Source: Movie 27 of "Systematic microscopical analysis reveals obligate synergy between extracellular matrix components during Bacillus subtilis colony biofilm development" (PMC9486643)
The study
The authors use time-lapse confocal microscopy to follow colony biofilms of B. subtilis NCIB 3610 growing on agar, and compare them with otherwise isogenic mutants lacking genes for extracellular matrix components.

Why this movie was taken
It is one of a set, wild type plus each matrix mutant, filmed at the biofilm-air interface, just interior to the zone where single-layer cell chains expand at the colony edge. This one is the sipW deletion mutant; SipW is the signal peptidase that processes the matrix proteins TapA and TasA for secretion. The inoculum mixed about 20% cells constitutively expressing GFP (bright) with 80% non-fluorescent cells of the same genotype (dark), to give contrast. Single panel, greyscale GFP. Fields in this study are generally oriented with the colony edge towards the right. Grown on MSgg agar at 30 °C; 10x objective; one frame every 18 min, clock from 12 h 0 min to 26 h 42 min of growth. Scale bar 100 µm.

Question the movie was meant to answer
How does the biomass just inside the colony edge change over time, and does it move, and if so in which direction?

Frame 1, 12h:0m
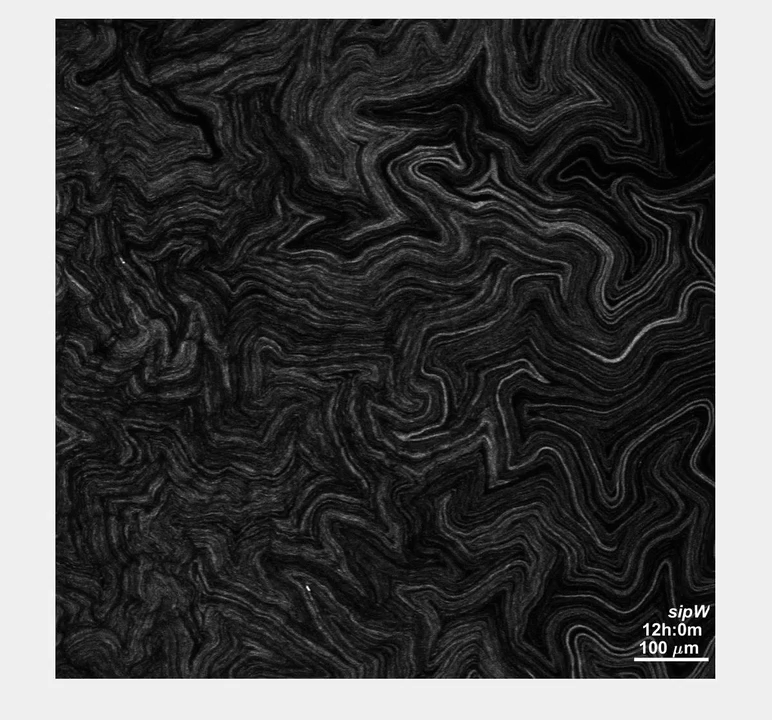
A *B. subtilis* colony biofilm expands on agar because its cells grow and divide without separating, forming long chains that push on one another. In the wild type, cells embed these chains in a secreted matrix of exopolysaccharide, TasA fibres with the accessory protein TapA, and the BslA surface coat. This mutant lacks SipW, so it should not process TapA and TasA normally, although the other matrix components are probably still made. The experiment asks how biomass just behind the expanding edge changes and moves without that protein scaffold. About a fifth of the founders made GFP constitutively, so GFP reports lineage rather than matrix expression, and dark bands are most likely non-fluorescent siblings rather than empty space.

At 12 h, chain bundles already fill the field. GFP lineages run as long, continuous strands beside dark ones, so descendants have stayed joined and poorly mixed. The strands fold into nested hairpins and sharp zigzags, as expected if chains elongate faster than they can straighten and buckle under compression. Toward the presumed colony edge, lineages form distinct strands separated by broad dark domains; toward the interior, folds are tighter, finer and less distinct, probably reflecting older, more compressed and perhaps layered growth. A single frame cannot show whether or where this biomass is moving.

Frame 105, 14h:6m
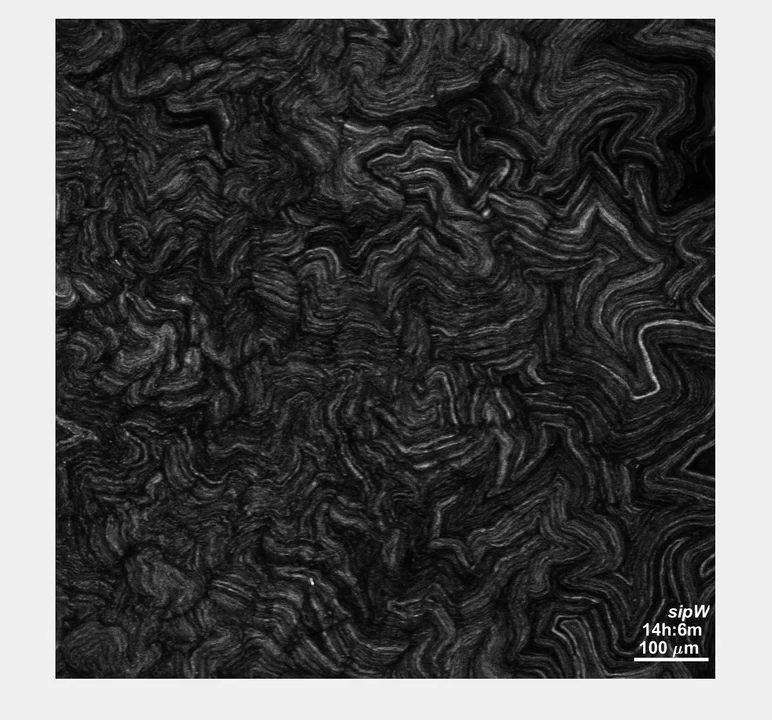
Chains keep elongating in confinement, and the resulting stress folds the biomass more tightly while pushing its edge-side part outward, mostly early in this interval. The outermost strands move about 8 µm in the first 18 minutes but only about 1 µm per 18 minutes from 13h:30m, roughly 24 µm in all. The brightest GFP lineage goes further: it swings from an open curve into a sharp elbow whose tip shifts roughly 60 to 70 µm, partly toward the presumed colony edge and partly along it. Landmarks in the older interior move only 2 to 4 µm, so the biomass is deforming under graded strain rather than sliding as one sheet.

Smooth bends become angular kinks, and a three-armed meeting point of lineages collapses into a compact knot. In other chaining *B. subtilis* biofilms, such threefold defects are where stress collects and chains lift vertically [PMC6533293]. Many long strands now look like short blocks separated by dark seams, a texture that has spread from the interior toward the edge. Chains there probably buckle out of the plane and pile over one another, though breakage could look similar. Several broad dark domains narrow as neighbouring lineages press in or ride over them. Mutant chains therefore still transmit compressive force; without the wild type, SipW's contribution cannot be judged.

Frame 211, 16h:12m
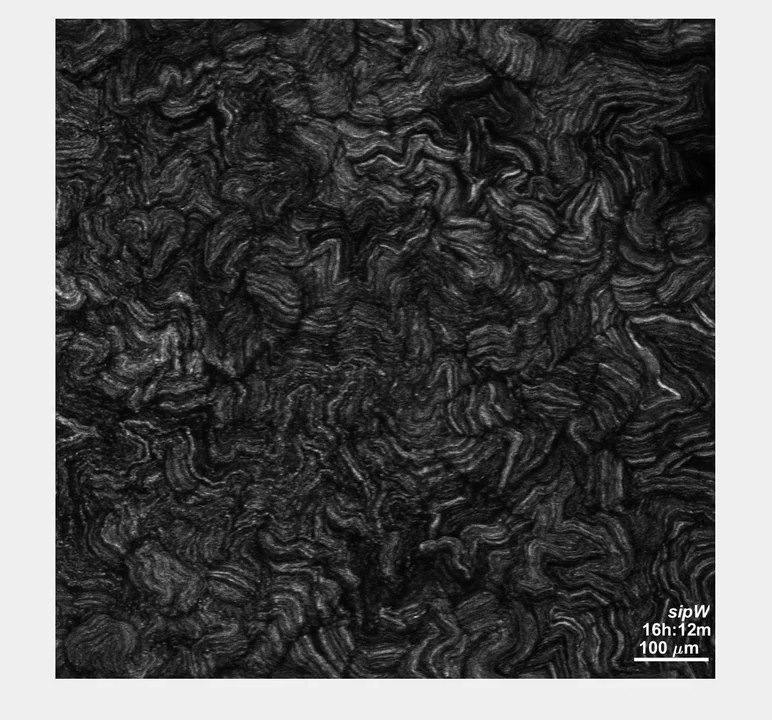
Growth stress is now folding the edge-side chains into the crumpled state the interior already had, while outward flow of the biomass almost stops. Most edge-side strands shift by only a few micrometres, little more than the 2 to 3 µm seen in the interior. The elbow of the brightest GFP lineage is a local exception: it creeps roughly 30 µm farther toward the presumed edge, about half its earlier shift, while its inner bend hardly follows. The limb between them tilts and the strand loses its smooth, continuous course, so this is a fold sharpening rather than the whole margin advancing.

Edge-side lineages that ran as long ribbons now form packets of parallel strands, tens of micrometres across, that meet at steep angles along dark seams; one bundle near the edge has curled into a rounded whorl. Neighbouring chains thus still bend together as bundles, although TapA–TasA fibre assembly should be impaired. The seams are probably sharp creases where chains dip out of focus, like the dark lines between domains described in other chaining *B. subtilis* biofilms [PMC6533293], though breakage remains possible. The dark domain near the edge keeps shrinking as GFP bundles crowd into it, consistent with growth being absorbed locally by folding, and probably by thickening.

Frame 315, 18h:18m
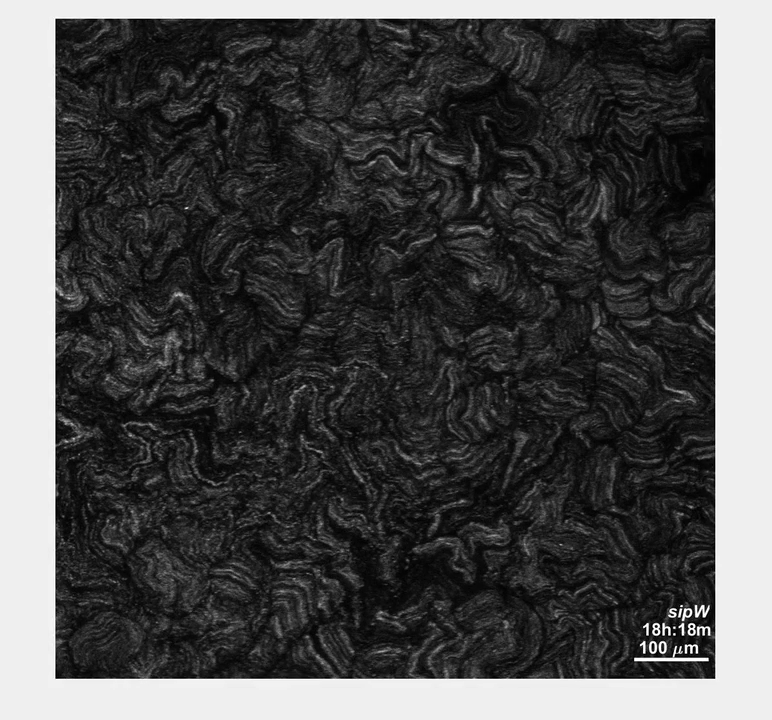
The colony's growth stress is now deforming chain packets already formed, with almost no net flow. Landmarks from the deep interior to the edge side shift only about 2 to 5 µm toward the presumed edge over two hours, without a clear gradient. The elbow tip of the brightest GFP lineage still advances about 20 µm, somewhat less than before, so its movement is a local fold tightening rather than outward transport of the margin.

Near the edge, a zigzag GFP bundle closes into a narrow fan as its limbs press together, and neighbouring packets become rounder and more tightly abutted. The brightest lineage's long limb fades relative to its neighbours while its tip remains visible, so chains are probably tilting out of focus or being overgrown. In the mid-interior, fine crumples give way to clearer, looping strands, perhaps upper-layer chains rising into focus.

Dark domains no longer simply shrink: some enlarge beside crowded GFP bundles, possibly because non-fluorescent kin are pushed up or the surface dips. *sipW* chains therefore remain cohesive enough to move as bundles.

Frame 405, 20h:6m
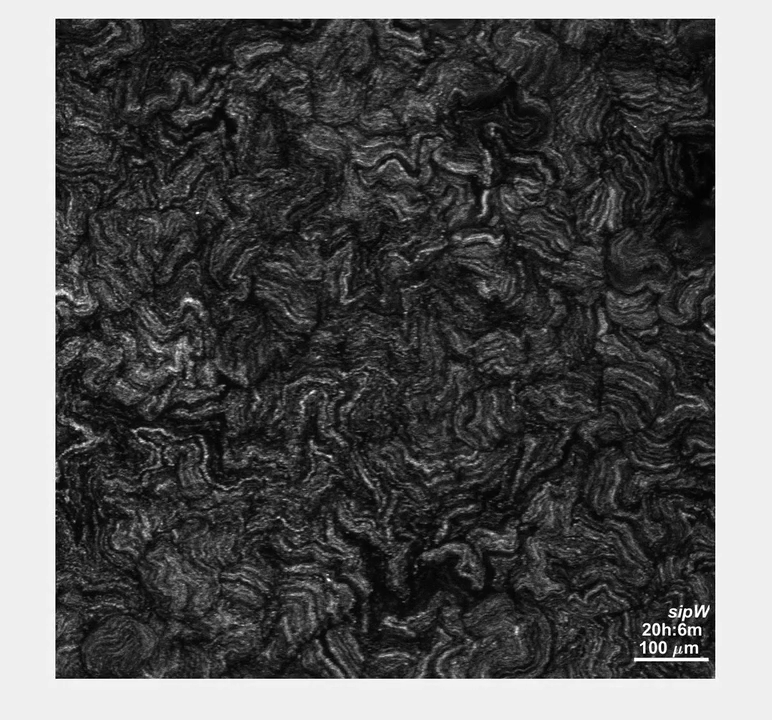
The biomass, nearly still until 18h:36m, starts to shift toward the presumed edge almost as a coherent sheet while its folds keep their pattern. The onset is abrupt: between 18h:36m and 18h:54m every region steps about 3 µm outward and about 4 µm along the edge. Afterward outward steps of up to about 4 µm per 18 minutes continue. By 20h:6m the deep interior has moved about 14 µm and the edge side 11 to 12 µm. Growth should not set the whole field moving at once, so stage drift, or the layer slipping over the agar, probably supplies much of this common shift. The difference of 2 to 3 µm cannot come from drift; it suggests that growth farther inside is beginning to compress the layer against its front.

Deformation continues locally. On the edge side, dark seams between packets become longer and more distinct, and the brightest lineage's elbow loses prominence among neighbouring strands. Several edge-side packets also brighten at 18h:54m and 19h:48m while the interior dims, then do the reverse, so much of their apparent darkening is focus on an uneven surface. Interior hairpins keep their shape, so *sipW* bundles hold together without normal TapA–TasA processing, perhaps through chaining and the remaining matrix.

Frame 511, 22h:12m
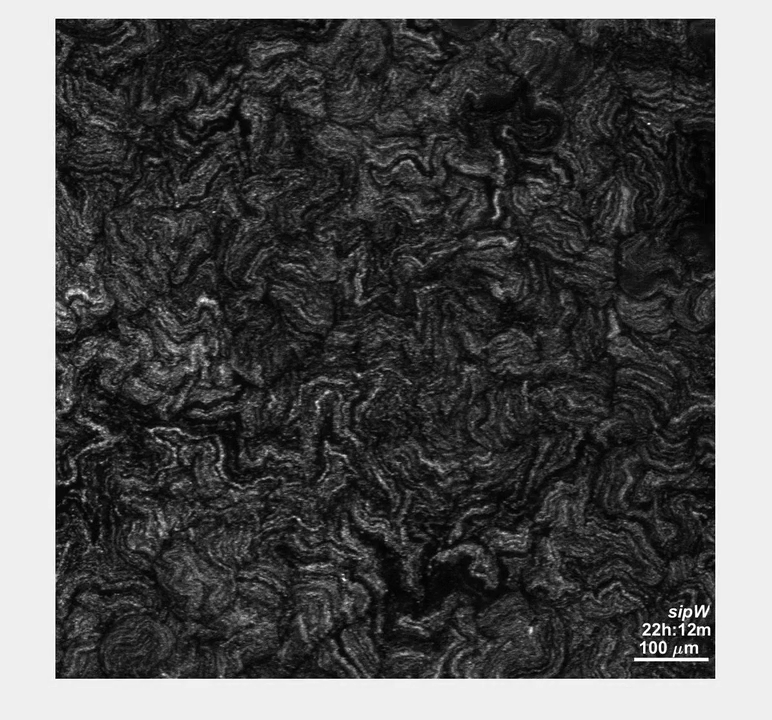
The *sipW* biomass keeps moving toward the presumed colony edge as a nearly coherent sheet, at about the pace set since 18h:54m. Interior landmarks shift about 22 µm with almost no sideways movement, or roughly 10 µm per hour, while edge-side packets shift about 18 µm. A common shift of this kind could still be slow stage drift or slip over the agar. The lag of about 4 µm is internal to the biomass: it reverses the early gradient, as if growth in the interior pushes material against a more resistant front and compresses it.

Little new folding accompanies the flow. Hairpins, whorls and rounded packets keep their shapes and neighbours, so the chains behave as an interlocked layer, probably held by entanglement, chaining and the remaining matrix. Near the edge, the dark domain persists. Some adjoining packets lose GFP signal at 20h:42m, 21h:36m and 22h:12m but recover it in between, while the interior changes in the opposite sense. This reversible swing fits a small focal shift over packets of different height, not overgrowth or loss of cells. Normal TapA–TasA processing is evidently not required for packets to stay together while the layer shortens.

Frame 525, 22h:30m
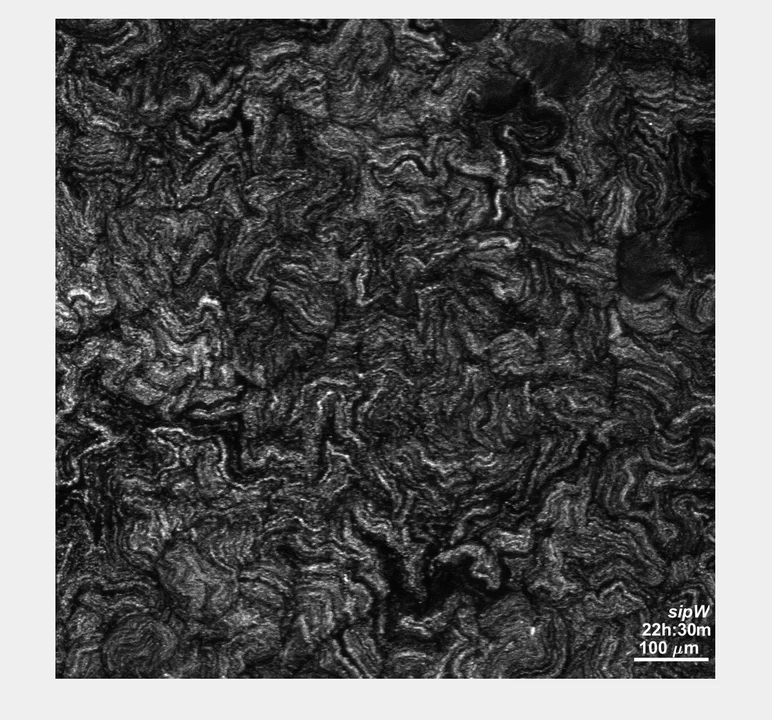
Whole chain packets on the edge side lose GFP signal together, while the surrounding biomass keeps its folds. Within 18 minutes, several rounded packets toward the presumed edge dim almost completely, and one that was already faint becomes nearly black. The loss stops at packet seams and takes bright and dark lineages alike, leaving neighbouring chains crisp and the interior brighter and sharper. This is a deeper version of the reversible dimming of the past two hours, so lysis or overgrowth by non-fluorescent kin is unlikely. More likely a small focal shift has left these packets outside the optical section, because each sits at its own height, as expected if compression displaces bundles as units.

Interior hairpins and seams shift by about 3 µm toward the presumed edge and edge-side strands by about 2.5 µm, in line with the earlier creep of roughly 10 µm per hour in the interior. The *sipW* packets still hold together.

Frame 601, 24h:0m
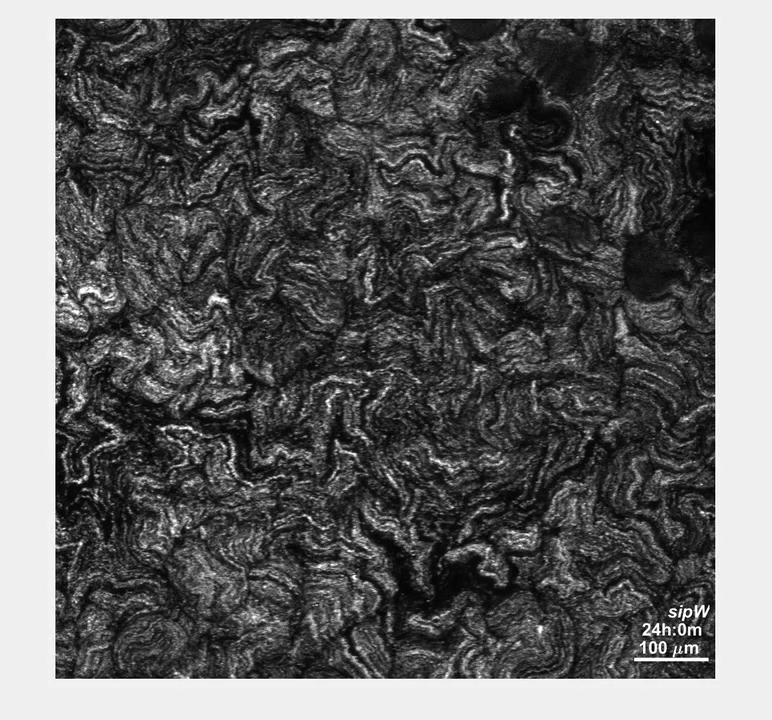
The *sipW* biomass is still creeping outward as an interlocked layer, while chains behind push slightly faster than the edge-side packets give way. Interior hairpins move about 13 µm toward the presumed edge in 90 minutes, and edge-side packets and bright strands only about 9 µm. This supports the reversed gradient seen earlier and is hard to explain by stage drift alone, which would move everything equally. The shortening is small, and hairpins, whorls and seams keep their shapes, so it is probably taken up by slight tightening of folds or by thickening.

The packet dimming again proves reversible. At 22h:48m several dimmed packets regained their GFP strands while the interior grew fainter, and from 23h:6m they were dim again. Such reversal rules out lysis as their cause and fits a shifting focal plane better than one-way bulging or sinking. Packets probably sit at different heights, so the creases mark real relief in the colony.

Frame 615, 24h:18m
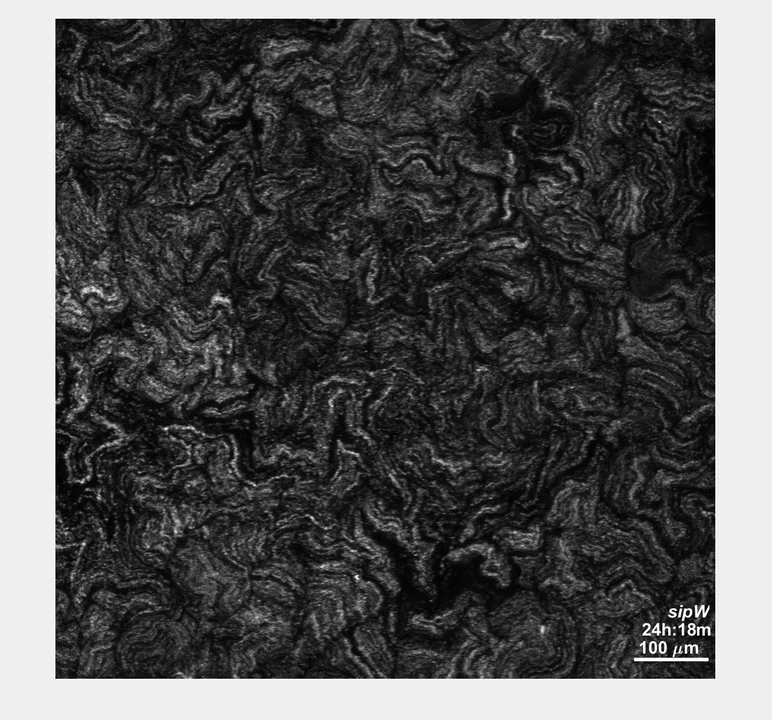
The *sipW* biomass barely rearranges in these 18 minutes. Its chain packets keep their folds, seams and neighbours, while interior hairpins shift about 3.5 µm toward the presumed colony edge and edge-side strands about 2.8 µm. The interior therefore still outpaces the edge side slightly, so the layer goes on shortening along the direction of creep.

Several edge-side packets that had been nearly black show their GFP strands again, one of them completely and others only faintly, while GFP dims across most of the remaining biomass, most clearly in the interior. The same opposed change occurred at 22h:48m, when recovery was fuller, so a focal shift is again the likeliest cause, rather than cells making or losing GFP. The recovered packets still contain continuous, parallel chains within the same borders, so they stayed intact while dark. This strengthens the view that packets sit at different heights, although whether the dark ones bulge upward or sink remains unresolved.

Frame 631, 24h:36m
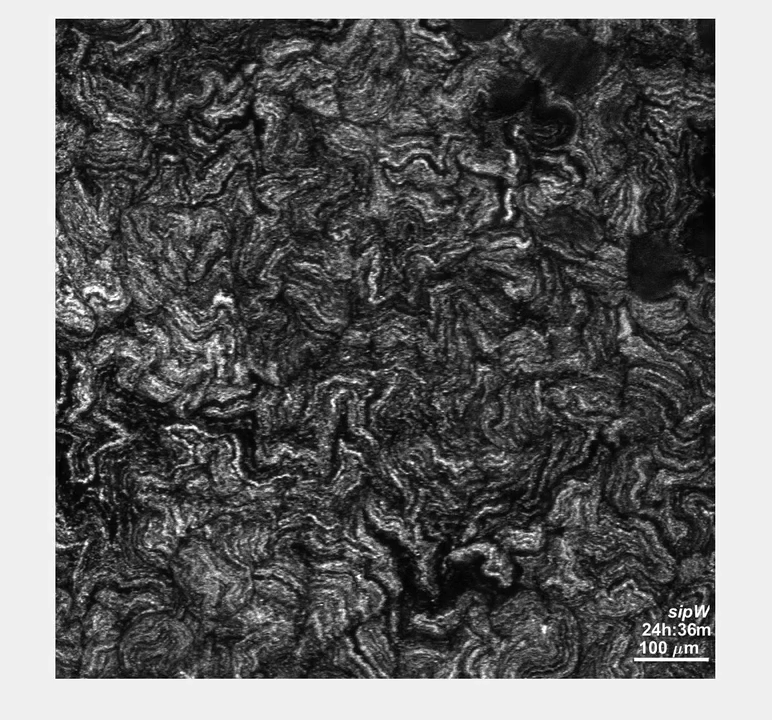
The *sipW* biomass keeps its folded architecture and shows no new rearrangement beyond the slow creep. Interior hairpins shift about 3 µm toward the presumed colony edge and edge-side strands just over 2 µm, so the layer is still being shortened slightly from behind. Each chain bundle keeps its curvature and neighbours, so growth is not visibly remodelling the packets on this timescale.

The GFP pattern has flipped back: strands brighten across the interior while a cluster of rounded edge-side packets turns nearly black, and one adjoining packet that was clearly striped now dims too. This repeats the earlier alternation, so it again reflects the focal plane meeting a surface of uneven height rather than altered GFP content. The broad dark creases deeper in the field stay dark in both states, so they are probably a different feature: deep folds or non-fluorescent kin. The alternating packets, with their smooth, convex outlines, could be domes pushed up by compression, but their direction of relief remains a guess.

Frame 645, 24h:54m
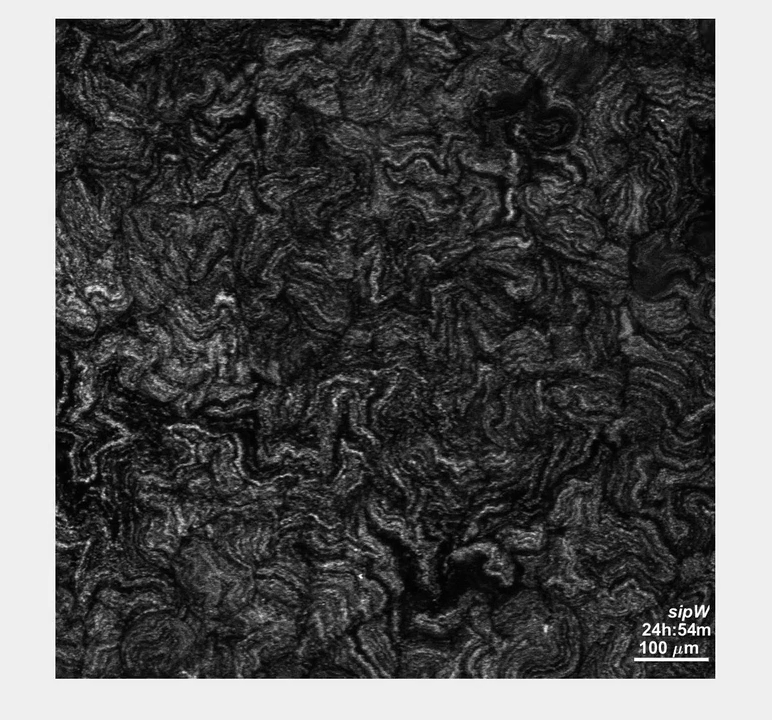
The *sipW* biomass holds its folded arrangement through this interval while creeping on. Interior hairpins and the bright GFP kinks beside them keep their shape and shift about 2.5 µm toward the presumed colony edge, against about 1.7 µm for edge-side strands. Growth is therefore not visibly reworking individual packets in 18 minutes, but the interior still gains slowly on the front.

GFP dims across most of the interior while the edge-side packets regain it, the same opposed swing as before and most simply a small focal shift. The recovery is uneven. One rounded packet shows its full set of parallel strands again, its neighbours nearer the edge return only faintly, and part of the darkest cluster stays nearly black around a curled bundle. Packets therefore probably sit at several different heights, as expected if compression displaces each bundle by a different amount. The strands reappear continuous and within the same seams, so the chains still hold together as units without normal TapA–TasA processing.

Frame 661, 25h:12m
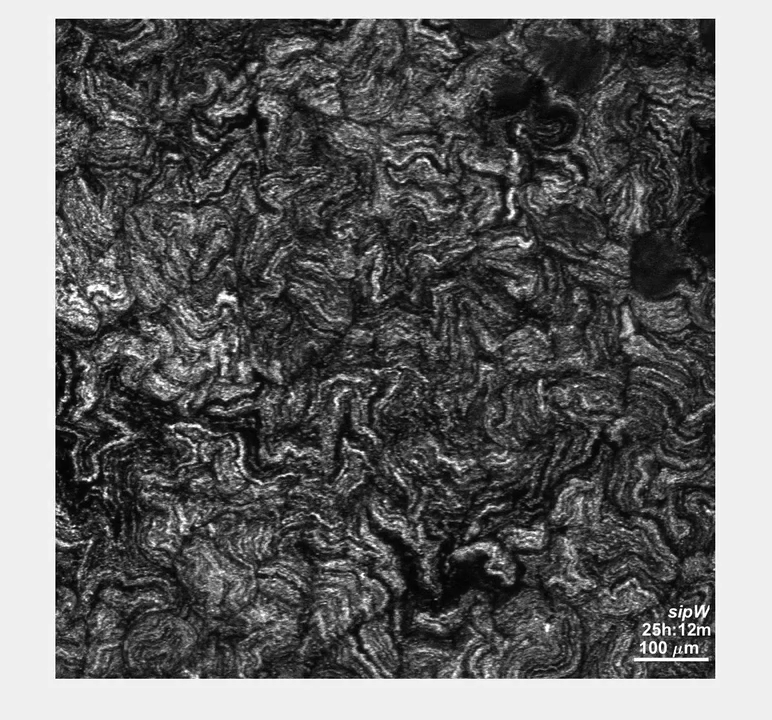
The *sipW* biomass keeps its packed, folded architecture, with no new buckling or breakage of chains. Interior hairpins and bright GFP kinks shift about 2.6 µm toward the presumed colony edge, and edge-side strands about 1.7 µm. The interior thus still outpaces the edge side, by an amount now similar from step to step, which fits steady compression against a slower front.

GFP brightens across nearly the whole interior while rounded edge-side packets go dark again, so this is most likely another focal swing, not new GFP synthesis. The dimming is graded: several packets become almost black, whereas an elongated neighbour dims but keeps faint parallel strands. Largely the same packets darken each time focus returns here, so their height differences probably persist for hours, as expected of bundles locked into place by compression. The deep dark creases farther inside stay dark in both states, supporting the view that they are a separate feature.

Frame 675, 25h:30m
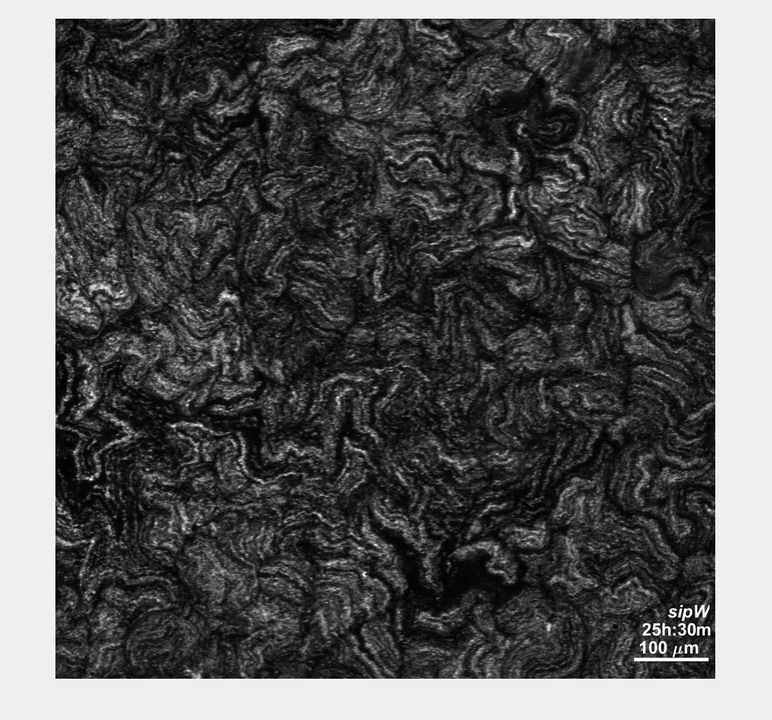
The *sipW* biomass stays locked in its folded arrangement, with no new buckling, slippage between packets or breakage visible. The slow creep continues: interior hairpins and bright GFP kinks shift about 2.5 µm toward the presumed colony edge, edge-side strands just under 2 µm, and the whole field about 1 µm along the edge. That uniform sideways part could be stage drift.

GFP dims over most of the interior while edge-side packets regain it, another focal swing rather than changed expression. The elongated packet recovers its full set of wavy, parallel strands, but the rounded packet nearer the edge recovers only partly: faint curved strands return on one side while the other stays dark, with no seam between them. This refines my earlier picture of packets rising or sinking as flat units, since at least this one is probably domed or tilted, as expected if compression bends a bundle out of the plane. Its strands remain continuous, so chains still cohere as bundles despite impaired TapA–TasA processing. Whether the packet bulges up or dips remains unresolved.

